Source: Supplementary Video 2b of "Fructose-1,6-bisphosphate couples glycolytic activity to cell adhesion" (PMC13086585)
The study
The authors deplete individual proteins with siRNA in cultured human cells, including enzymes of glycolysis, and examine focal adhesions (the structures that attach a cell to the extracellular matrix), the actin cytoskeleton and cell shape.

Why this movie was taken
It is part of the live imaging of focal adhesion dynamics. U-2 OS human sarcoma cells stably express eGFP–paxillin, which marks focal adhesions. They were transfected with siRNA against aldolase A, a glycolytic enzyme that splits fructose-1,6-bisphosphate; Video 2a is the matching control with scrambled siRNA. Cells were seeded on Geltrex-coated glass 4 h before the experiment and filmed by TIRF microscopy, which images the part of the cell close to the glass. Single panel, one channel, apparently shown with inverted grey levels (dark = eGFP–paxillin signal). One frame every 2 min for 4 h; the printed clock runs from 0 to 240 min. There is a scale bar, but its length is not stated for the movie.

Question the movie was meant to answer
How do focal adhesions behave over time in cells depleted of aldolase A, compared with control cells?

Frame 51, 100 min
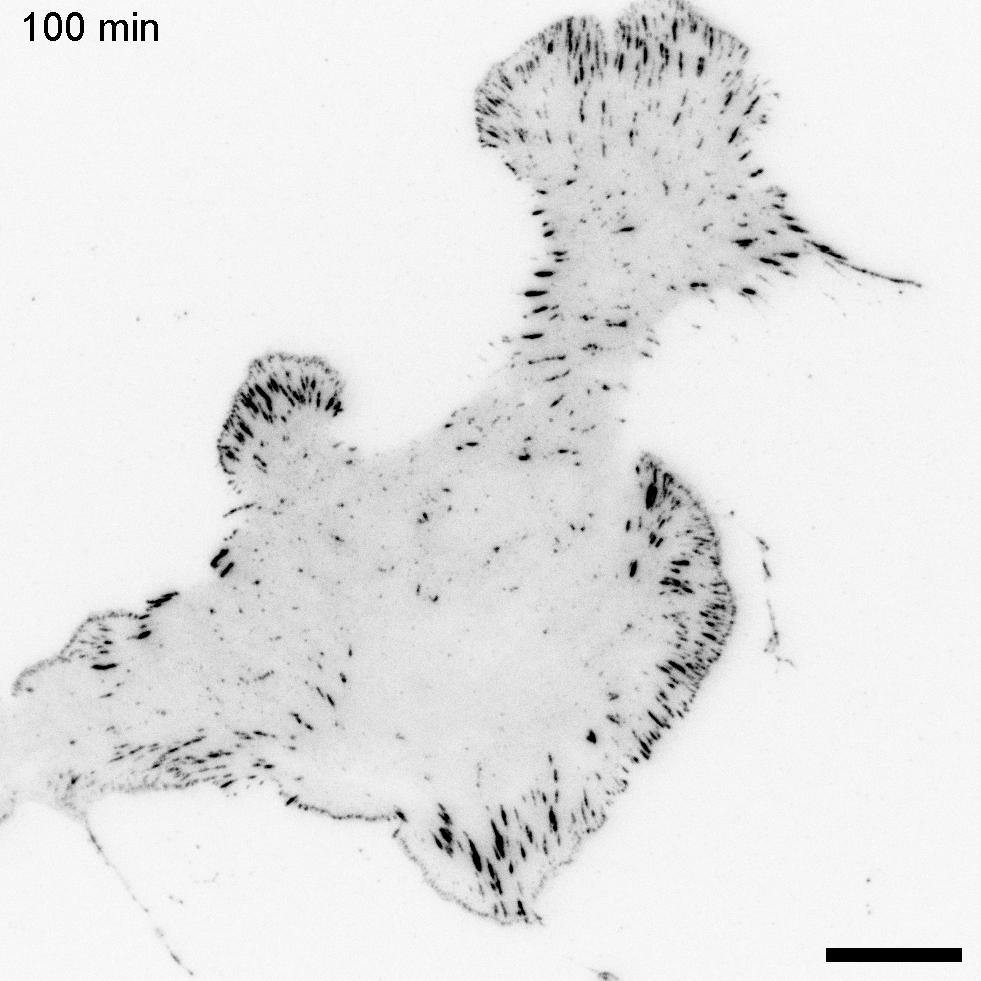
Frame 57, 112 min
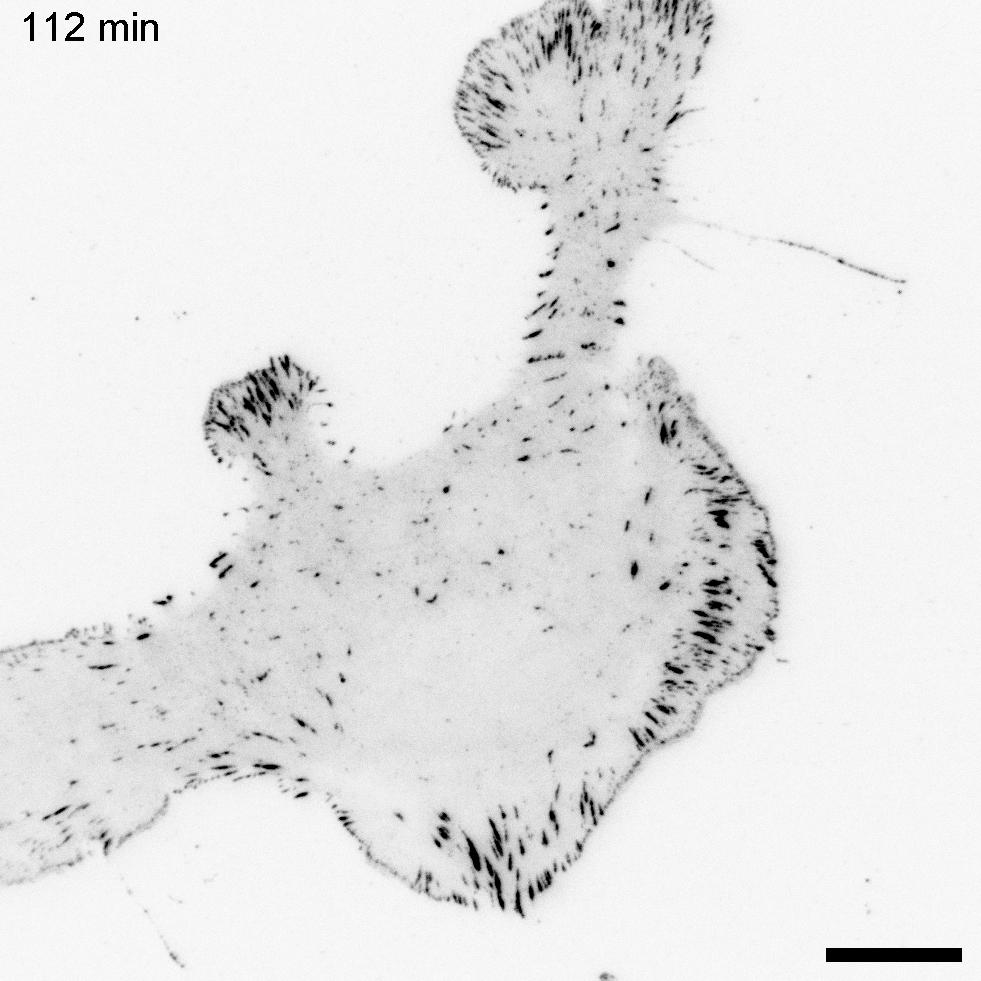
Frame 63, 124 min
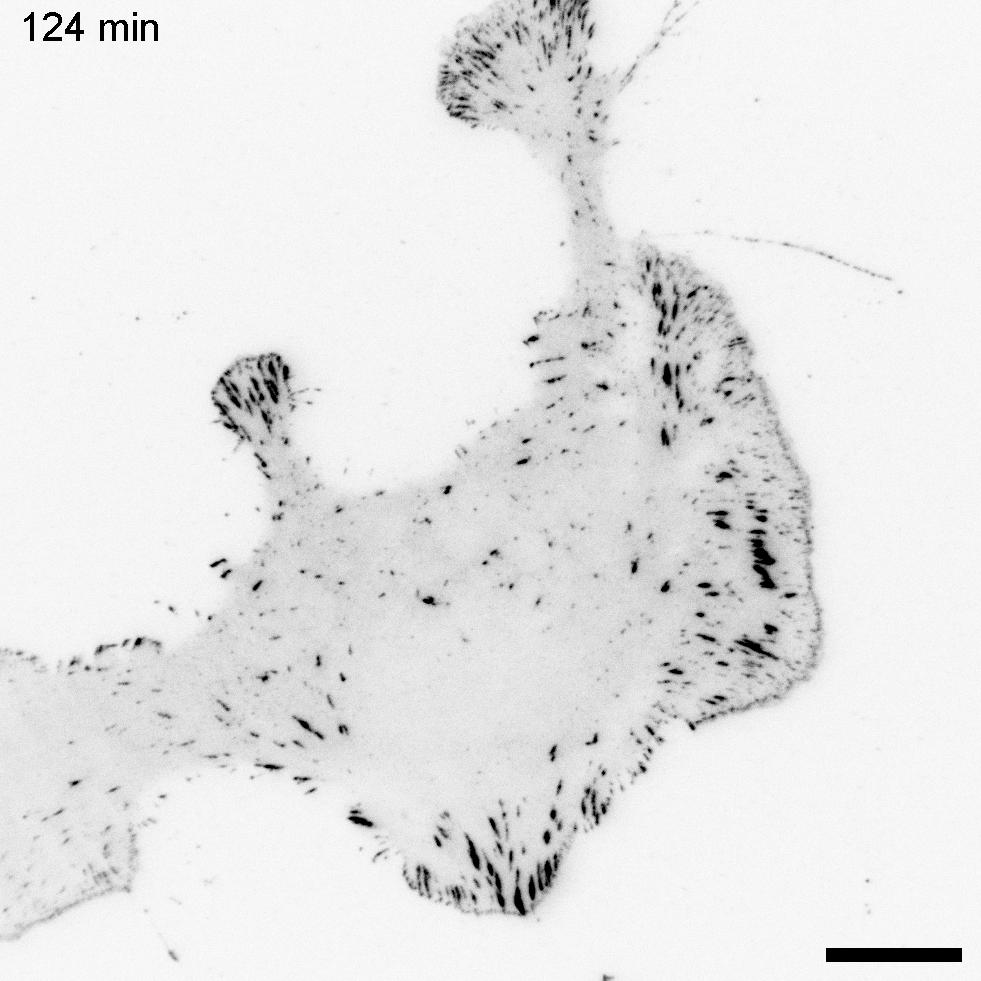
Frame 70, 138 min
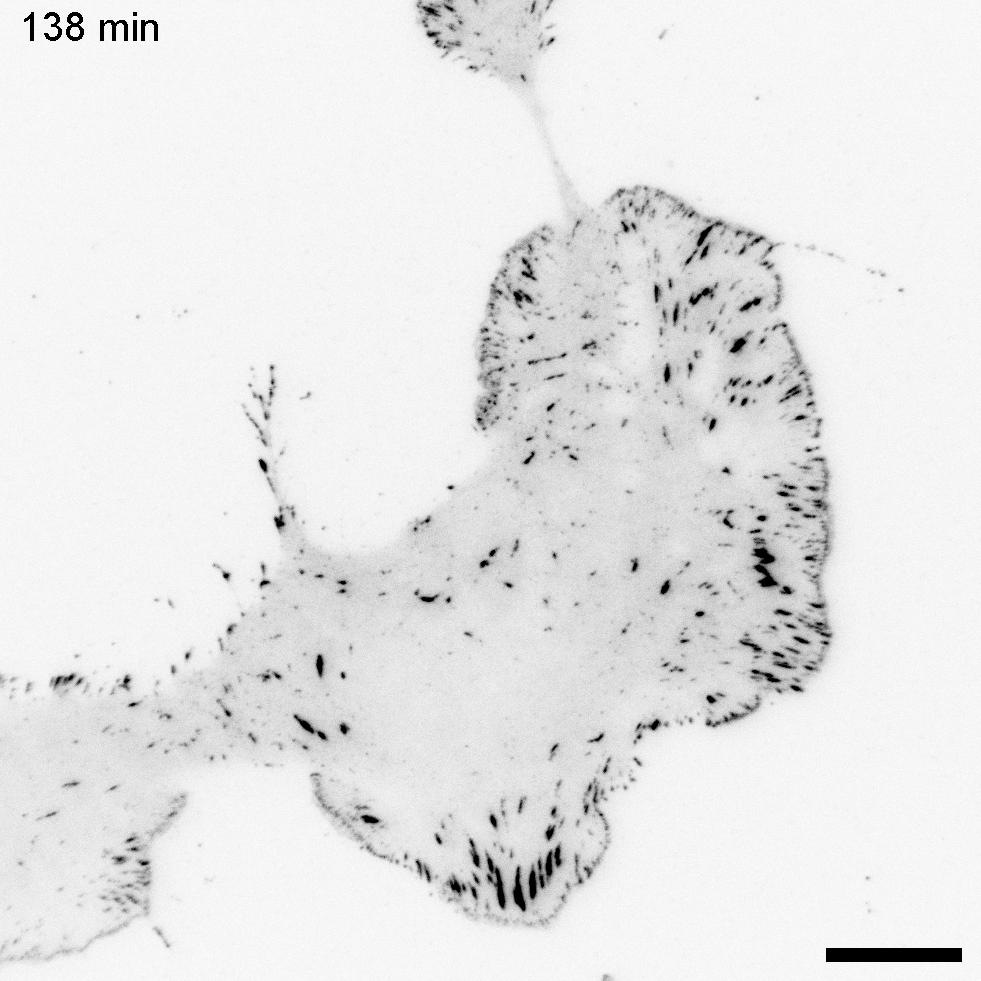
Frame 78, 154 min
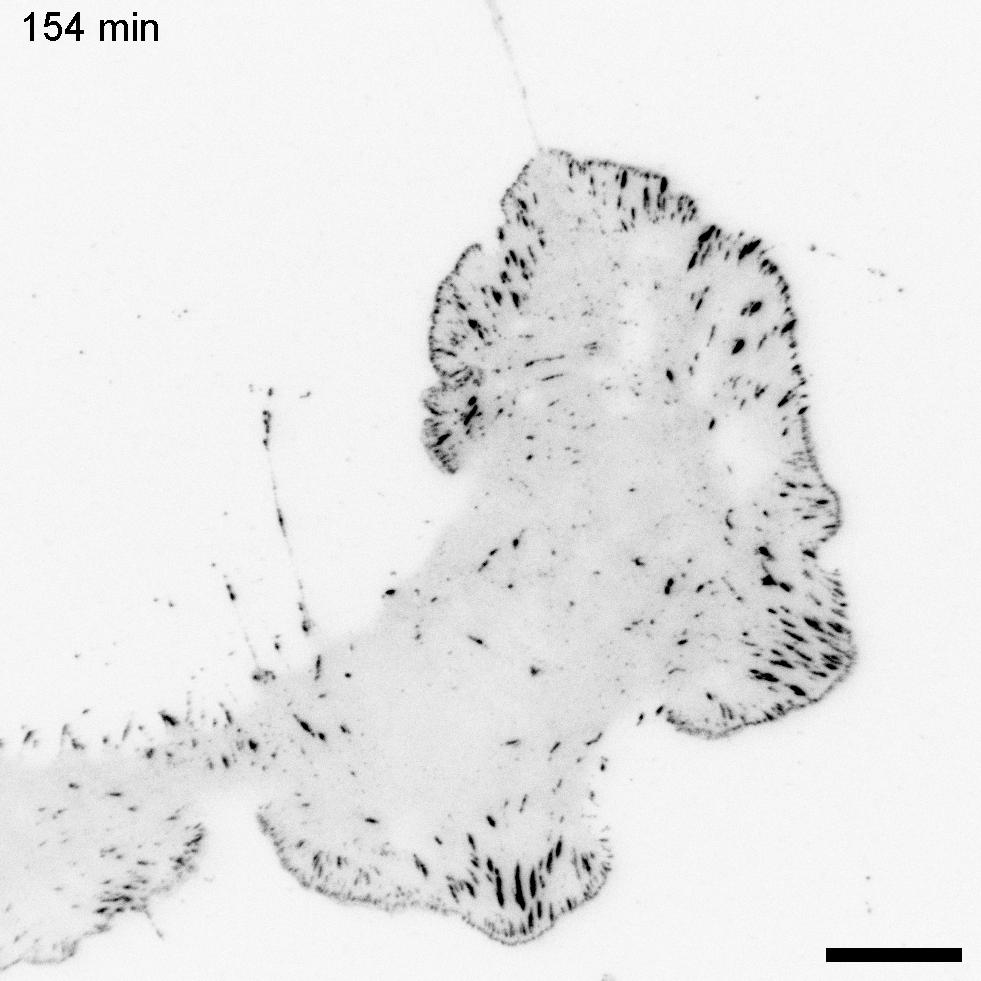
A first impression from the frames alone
A column of blocky plaques forms where the abandoned strand's paxillin spots had been, and outlives its neighbours. Seen: the isolated strand keeps paxillin spots at 96-102 min. The front sweeps over it at about 102-106 min, and by 116-124 min a stack of unusually broad plaques lies at nearly the same place in the fixed close-up view, arranged along the strand's line and not as an ordinary radial row. It remains recognisable until about 144-150 min while the older radial band behind it largely breaks up. Note 8 suggested reuse; the matching position and different lifetime make that testable. Inference: left-behind integrin patches, membrane or remodelled matrix act as a template for strong adhesions. Alternatives: the edge paused there for other reasons, or the strand was swept along and merged.

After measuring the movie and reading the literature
Cell rebuilds large adhesions on its abandoned strand
In one event in one cell, when the advancing edge ran back over a thin strand the cell had left behind, two of three surviving adhesion spots on it grew about eightfold in roughly 15 minutes into an unusually large adhesion plaque.

This is one event, on one strand of one cell, and it is not a general rule: of 49 isolated spots later crossed by the edge in this movie, 12 ended above the 90th percentile of nearby clean ground, which is not significant overall. No integrin, membrane or force channel exists, so mechanism is untested, and a formal shuffled-overlap test for the strand was not run.

A cell retreating from its lower right corner leaves a thin strand bearing paxillin spots. Its link to the upper body is no longer visible by about 94-98 min, so it looks abandoned, although cutting is not proven. Another front of the same cell touches it at 102-104 min.

The reported event is real. All three tracked spots have an adhesion at their site by 112 min, and two of three become large. At those two, paxillin fades but never disappears, starts rising when the edge arrives, and grows about eightfold in some 15 min. The upper spot turns towards the cell on contact, which suggests pulling. The two elongate along the strand, widen and merge into a blocky column, fifth largest of 104 nearby adhesions and present for 46 min. The row behind had a median life of 8 min, but some adhesions ahead lasted as long or longer.

Not everything fits. The strand segment between the plaques and the lowest spot gave less than its local control, the fine pattern along the strand is poorly kept (correlation 0.10), and the gap also brightened somewhat. The edge slowed at the upper spot and by eye lingered just beyond the strand for a few minutes, so a pause may have helped growth. It does not explain why plaques sit at the old spots. Re-engagement of surviving adhesions is the best reading, about 65% likely; special matrix under the old anchor remains possible.

Similar growth is seen by eye on two other strands of this cell and on an attached strand in control Video 2a, so aldolase loss need not be involved.

The paper does not describe this; its Fig. 4e appears to show the same cell earlier, ending before the overrun. The principle is known: retraction-fibre adhesions can turn back into focal adhesions (PMC10920918), and overrun filopodial adhesions elongate and widen (PMC4167701). What remains is a clear example in a migrating cell re-crossing its own strand. Labelling integrin and membrane, and bleaching the strand before contact, would decide it.

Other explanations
1) Ordinary maturation while the edge lingered at the strand (about 18%). For: at A's height the mask edge slowed from about 6.3 px/frame (frames 44-50) to 4.3 (frames 54-60); just before contact (frames 49-52) it moved only 2-6 px/frame at B; and by eye in the overlays the visible edge stays near x 775-780 over frames 56-58, which the blurred mask does not show. Against: at B the mask speed is 4.3-5 px/frame before (frames 44-50) and about 5.3 after; the plaques sit at the spots, while the similarly crossed gap fills less. A pause may well contribute to growth without setting position.
2) Ligand-rich or altered matrix under the former corner anchor, rather than the spots themselves (about 14%). For: this was strong-adhesion ground. Against: A and B are continuous and growth starts from them. Not excluded without matrix and integrin labels.
3) Strand swept up and bundled (about 3%). For: A shifts and turns. Against: at frame 57 A, B and C plaques are within about 9 px of the former spots.
4) Strand never severed: affects wording more than mechanism; the link is no longer visible by frames 48-50, but paxillin is not a membrane marker.
5) Display artefact: excluded by continuity over many frames.

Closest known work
PMC10920918 (opened by keyword; Lukas et al. 2024), the nearest: focal adhesions convert to non-canonical adhesions including migratory retraction fibres, and these can turn back into focal adhesions for efficient respreading on a stable alphaV-beta5 scaffold. Same: strand adhesion becoming a focal adhesion at a fixed site. Differs: here paxillin persists on the strand, in a freely migrating aldolase-depleted U-2 OS cell, without an integrin label.
PMC4167701 (opened by keyword; Hu et al. 2014): filopodial shaft adhesions elongate when overrun by the lamellipodium and widen once it stops; overrun without pausing does not stabilise them. Same: elongation then widening, perhaps also the pause. Differs: forward filopodia, not an abandoned strand.
PMC7614879 (opened by keyword): daughter cells respread along retraction fibres. Same: memory of former shape. Differs: mitosis.
PMC10431708 (abstract opening only): fibroblast tracks guide cancer cells through clathrin structures; another cell follows, no focal adhesion regrowth.
Left as new: one directly seen case of an interphase cell re-crossing its own strand, with unbroken paxillin from strand spot to large plaque.

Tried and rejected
Spot-by-spot templating along the strand: correlation 0.10, not claimed. Generalisation to all isolated spots: 12 of 49 above the 90th percentile, p=0.24; larger spots 8 of 22, p=0.068. Unique longevity: rejected. Absence of an edge pause, claimed in an earlier draft: withdrawn, because the edge slowed at A's height and by eye lingers over frames 56-58. Aldolase-specific effect: no evidence. A check's fixed boxes for the lower tip and the streak are not used, as the tip signal falls to near zero when the object leaves its box; point C's edge distance there is unusable because the strand entered the cell mask. Checks returned no output and were rerun in smaller form. No physical scale is used: Methods give 0.122 um per pixel, but the 25 um bar of Fig. 4e implies a different movie scale.

